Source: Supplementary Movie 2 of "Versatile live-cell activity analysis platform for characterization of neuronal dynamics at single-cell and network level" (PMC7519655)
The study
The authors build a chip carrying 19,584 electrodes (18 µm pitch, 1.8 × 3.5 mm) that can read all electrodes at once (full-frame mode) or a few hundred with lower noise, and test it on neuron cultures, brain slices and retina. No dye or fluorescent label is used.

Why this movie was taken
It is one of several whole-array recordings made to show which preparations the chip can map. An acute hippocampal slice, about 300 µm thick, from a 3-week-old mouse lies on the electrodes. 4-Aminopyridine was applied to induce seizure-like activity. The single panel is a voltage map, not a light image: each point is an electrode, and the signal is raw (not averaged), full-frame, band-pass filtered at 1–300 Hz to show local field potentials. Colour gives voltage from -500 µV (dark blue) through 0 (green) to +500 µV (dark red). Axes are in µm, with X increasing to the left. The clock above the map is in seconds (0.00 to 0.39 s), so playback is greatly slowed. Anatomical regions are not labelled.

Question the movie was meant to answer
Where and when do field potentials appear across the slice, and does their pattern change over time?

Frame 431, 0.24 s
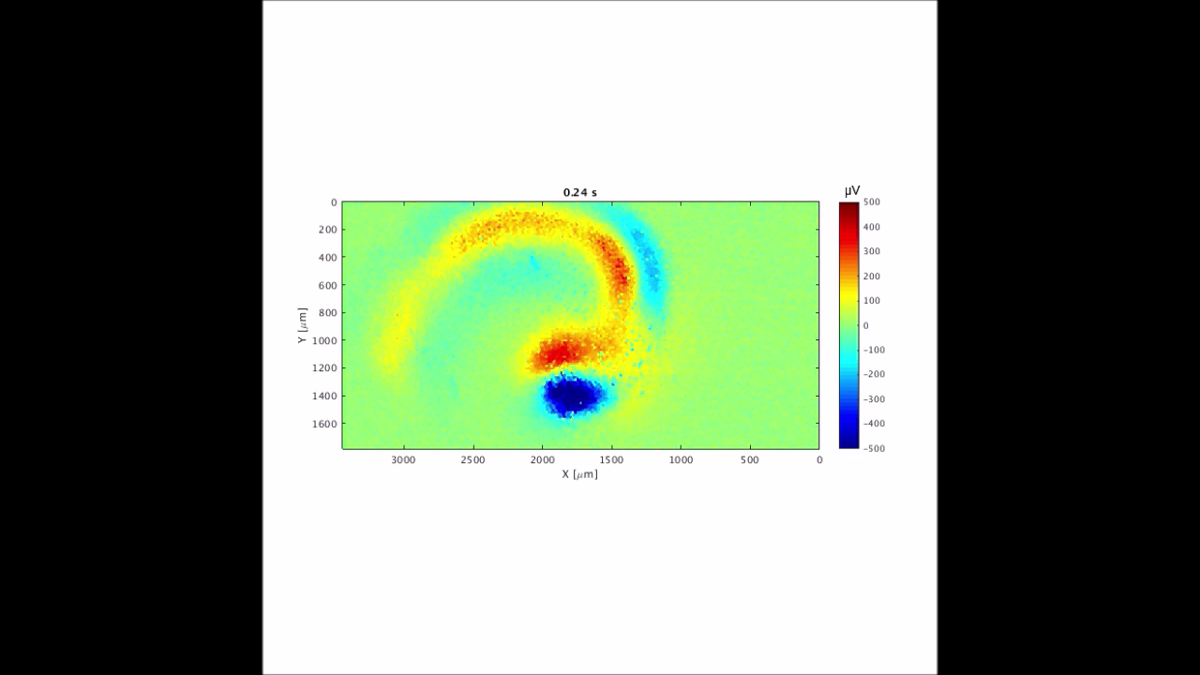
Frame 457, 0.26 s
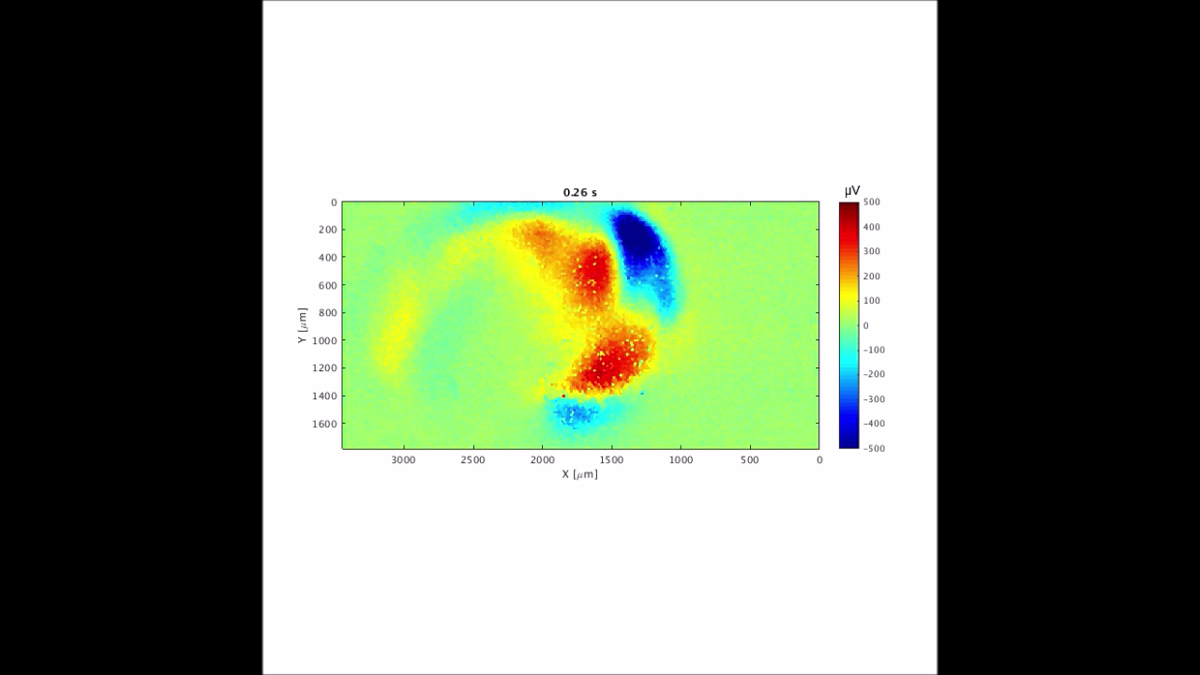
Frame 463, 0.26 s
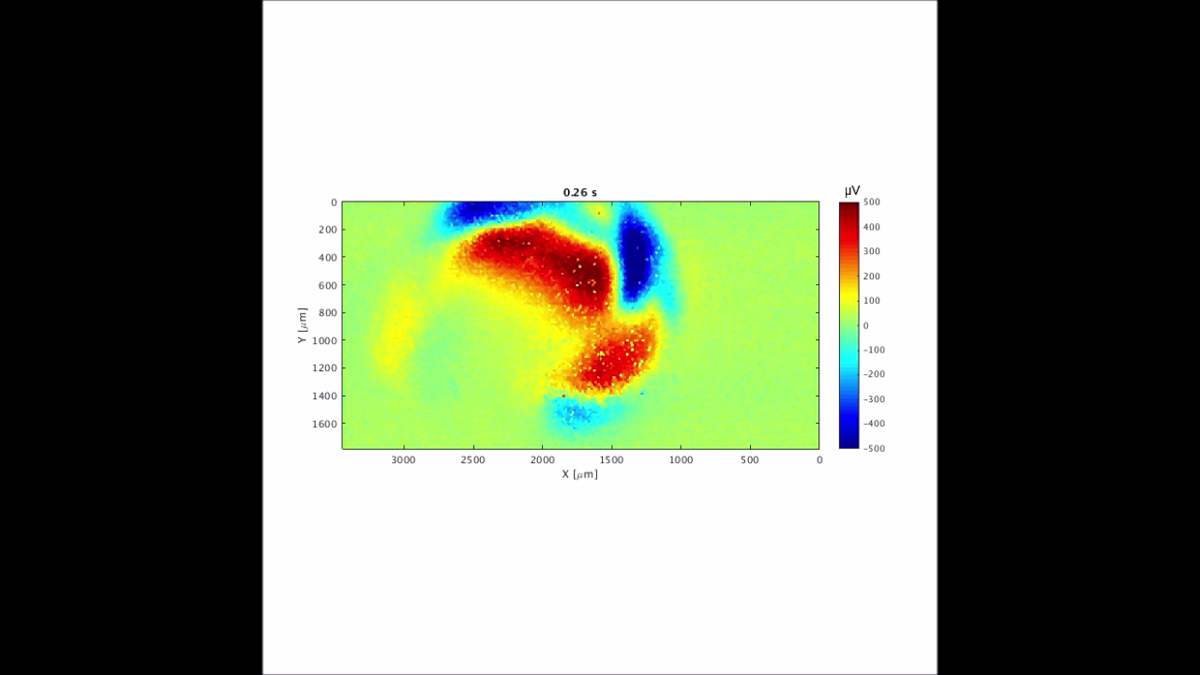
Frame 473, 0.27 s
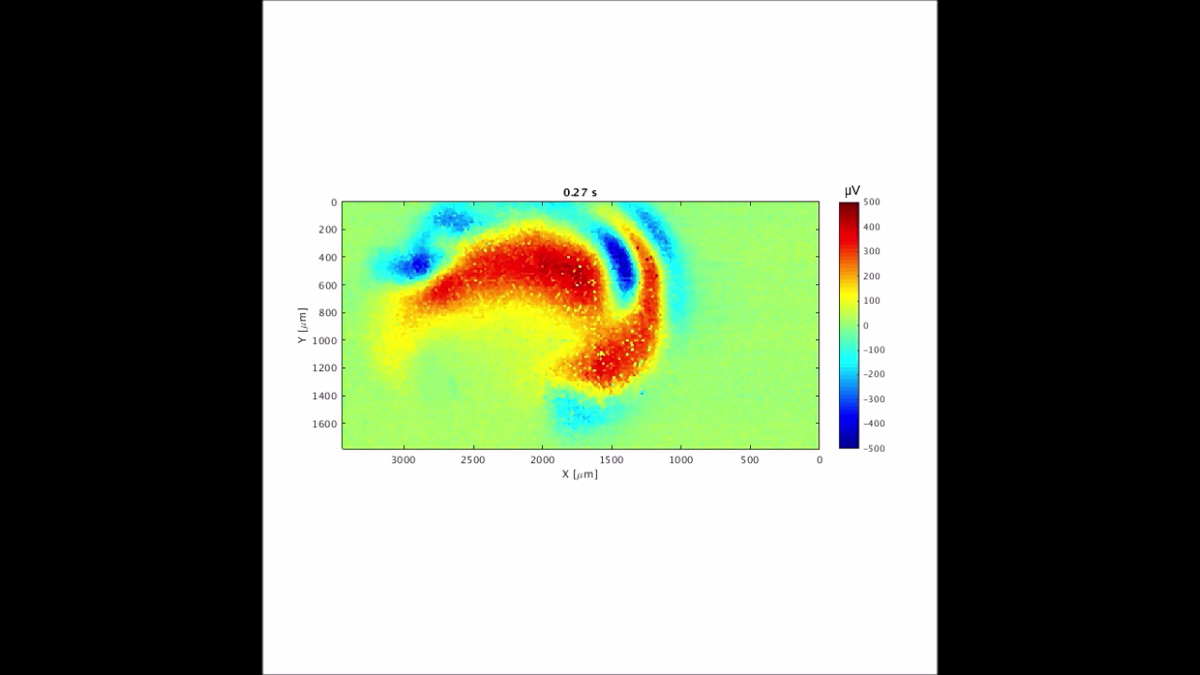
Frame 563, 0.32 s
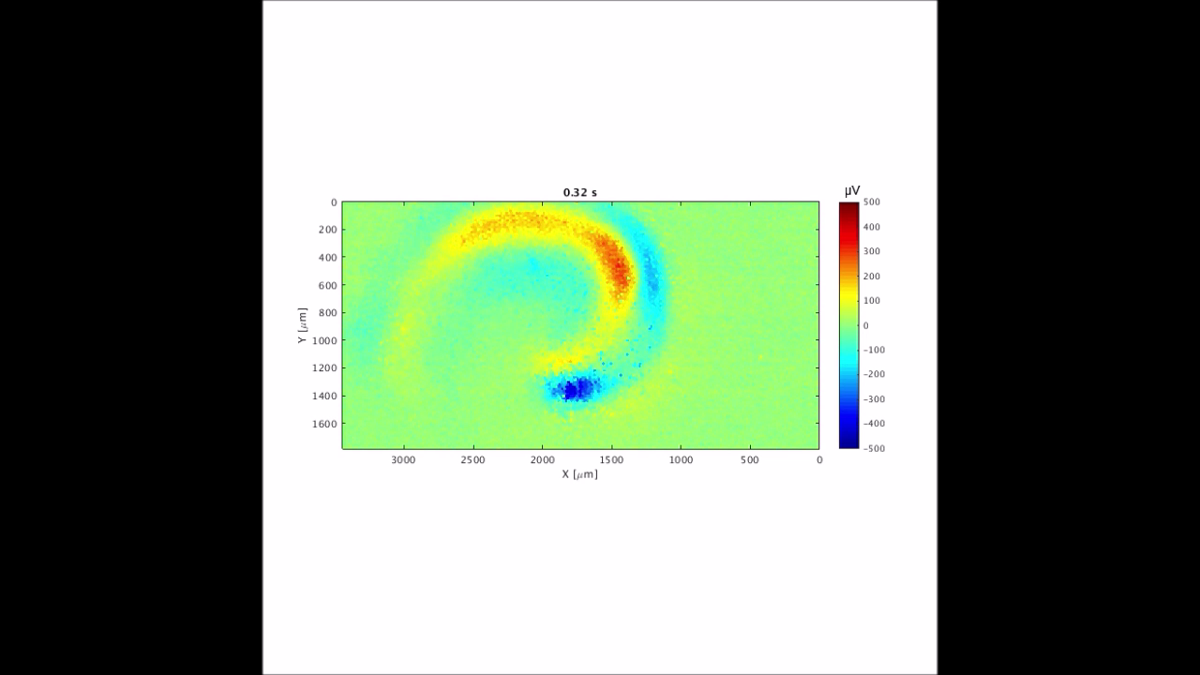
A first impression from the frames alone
A focal sink rebuilds twice over tens of ms with the same geometry, but only the first build-up ignites a discharge. Seen: an outer sink paired with an inner source grows slowly from about 0.20 to 0.24 s and spreads. A sink of about -400 µV is again present in nearly the same place from about 0.29 to 0.32 s, then eases without spreading. The first build-up widens and its inner source strengthens before ignition, whereas the second stays compact and its inner source remains weak. Inference: ignition may need recruitment of a minimum area, or recovery of the neighbours, rather than local field strength alone. The slow rise suggests summed synaptic, persistent inward or GABA-driven current more than one spike volley. This is a success-and-failure pair within one slice.

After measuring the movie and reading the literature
Brain-slice negative wave recurs, re-fires only once
In one drug-treated mouse hippocampal slice, a slow negative wave appears at one end of CA3 after each of two discharges; the first wave grows past the display limit and leads into a second discharge, while the other peaks at a shallower level and fades.

Three things cannot be tested here: spike firing, true depth beyond the ±500 µV display limit, and drug effects. The cause of ignition therefore stays open. Region names are inferred from slice shape.

The reader saw one spot at the hilar end of CA3 turn negative twice, igniting a discharge only the first time. Both negativities are real and far above the 6 µV noise. The first passes the display limit at about 237 ms and flips at 251-255 ms as a discharge leaves. The second peaks at -438 µV at 306-319 ms and fades, with nothing further to 0.69 s. That is 1 of 2, in one slice.

The 'matched pair' weakens on measurement. The first is deeper by an unknown amount. When both stand at -438 µV their areas are nearly the same, so area adds nothing as a separate predictor. The inner source surges only in the last 5-10 ms, though it is already larger at equal depth, and the neighbouring CA3 also differs; these points favour the reader but follow a larger preceding discharge. The second focus starts about 50 µm away and drifts.

The more ordinary view is that each discharge leaves a slow field. A trough follows 2 of 2 discharges in the movie and 3 of 3 events in Fig. 3c, recorded at practically this point, with no visible re-firing in those three. The figure is too coarse to exclude a brief one. Away from the focus the slice resembles itself after both discharges: r 0.79-0.84 at equal lag, 0.93-0.94 at the best-chosen frame.

What the first build-up adds is modest until late. Averaged over the focus it grows from -164 to at least -375 µV between 225 and 250 ms, while the second never passes -154 in frames checked. Point residuals are smaller, and part of the difference is a shift in shape. Recurrent excitation is a plausible cause, not a shown one.

A 1-Hz filter undershoot fails at the first focus, but with restored peaks could supply most of the second trough at its own centre in the worst case, and perhaps much of the drift after 0.5 s.

The first discharge starts at the other end of CA3 while this focus is near baseline, and the second starts here: one doublet. Variable origins of 4-AP events are published (PMC3496908). The source text reports only CA3-to-CA1 propagation. Observation partly confirmed; the ignition rule cannot be judged from one success and one failure.

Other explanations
1. Minimum area or neighbour recovery decides ignition (first reader): 0.1. Against: areas nearly the same at equal depth. For: neighbouring CA3 differs, +100 to +170 µV in build-up 1 at 228-247 ms against about +57 to -20 in build-up 2 at its peak, and the inner source is larger in build-up 1; both are confounded with the larger first discharge. Test needed: many build-ups; not runnable.

2. Local depth threshold alone: compatible (more than 500 against 438 µV), 1 of each, so untestable. 0.15 as a sufficient rule.

3. 1-Hz high-pass undershoot as the main cause of build-up 2: 0.15. At focus 1, corrected voltage stays at -478 µV or deeper for first- and second-order filters. At focus 2, with clipped positives restored to 1500 µV and a second-order filter, it shrinks from -412 to -146 µV, so there the filter could supply most of it in the worst case. With negatives restored too it is -331. V against minus its integral gives local r -0.15 at 311 ms but 0.72-0.78 at 519-662 ms: late drift may well be filter. Filter order is not stated in the passages found.

4. Slow GABA-driven hilar wave: 0.08, not excluded; known ones last about 1 s (PMC3897672).

5. Display, compression or electrode artefact: 0.02; off-slice residual stays at 2.2-2.9 µV.

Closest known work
Nearest opened: PMC3496908 (passages): 4096-electrode maps of 4-AP interictal events in mouse cortico-hippocampal slices. Same: millisecond voltage maps, events from CA3 to hilus and CA1, more than one route. Differs: separate events classed by origin (CA3 or entorhinal); no paired build-ups and no post-discharge trough in the passages read. Left as new: one example of a discharge followed by a second that starts at the other end of CA3.

PMC3897672 (opened): 4-AP events restricted to CA3 or spreading to dentate (0.28 s against 1.2 s in hilar interneurons). Differs: not build-ups within 0.2 s.

PMC2770848 (opened): sharp-wave initiation in CA3, mossy-fibre drive, threshold, possible reverberation. Differs: no convulsant, no map.

PMC6123792 (opened): nothing relevant in the passages returned.

PMC5487389 (search abstract only): neonatal CA3 population bursts followed by an afterhyperpolarisation.

Classic work on population-burst threshold and afterdischarges was not found by this search and is not used as a test.

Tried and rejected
Minimum-area rule as independent evidence: not supported. My own 'extra focal sink' of -336 to -475 µV from a check: narrowed, since the large residual lies off-centre and the focal residual is -70 to -196 µV, close to the self-comparison range until about 242 ms. My best-frame match r 0.93-0.94: narrowed to 0.79-0.84 at equal lag. Undershoot as sole cause: unlikely at focus 1, not excluded as a large part at focus 2. Zero-phase ringing: no pre-event undershoot (-0.2 and -0.5 µV). Fast residual as spike proxy: focus 10-13 µV in build-up 1, 6-11 in build-up 2, off-slice 2.2-2.9; it leans to more fast activity in the first but is confounded by slope, compression and the 300-Hz limit. Pixel speckle: repeats between frames and reverses later, so more like electrode gain or saturation than firing. Focal sink as a general trigger: rejected, the first discharge began elsewhere.

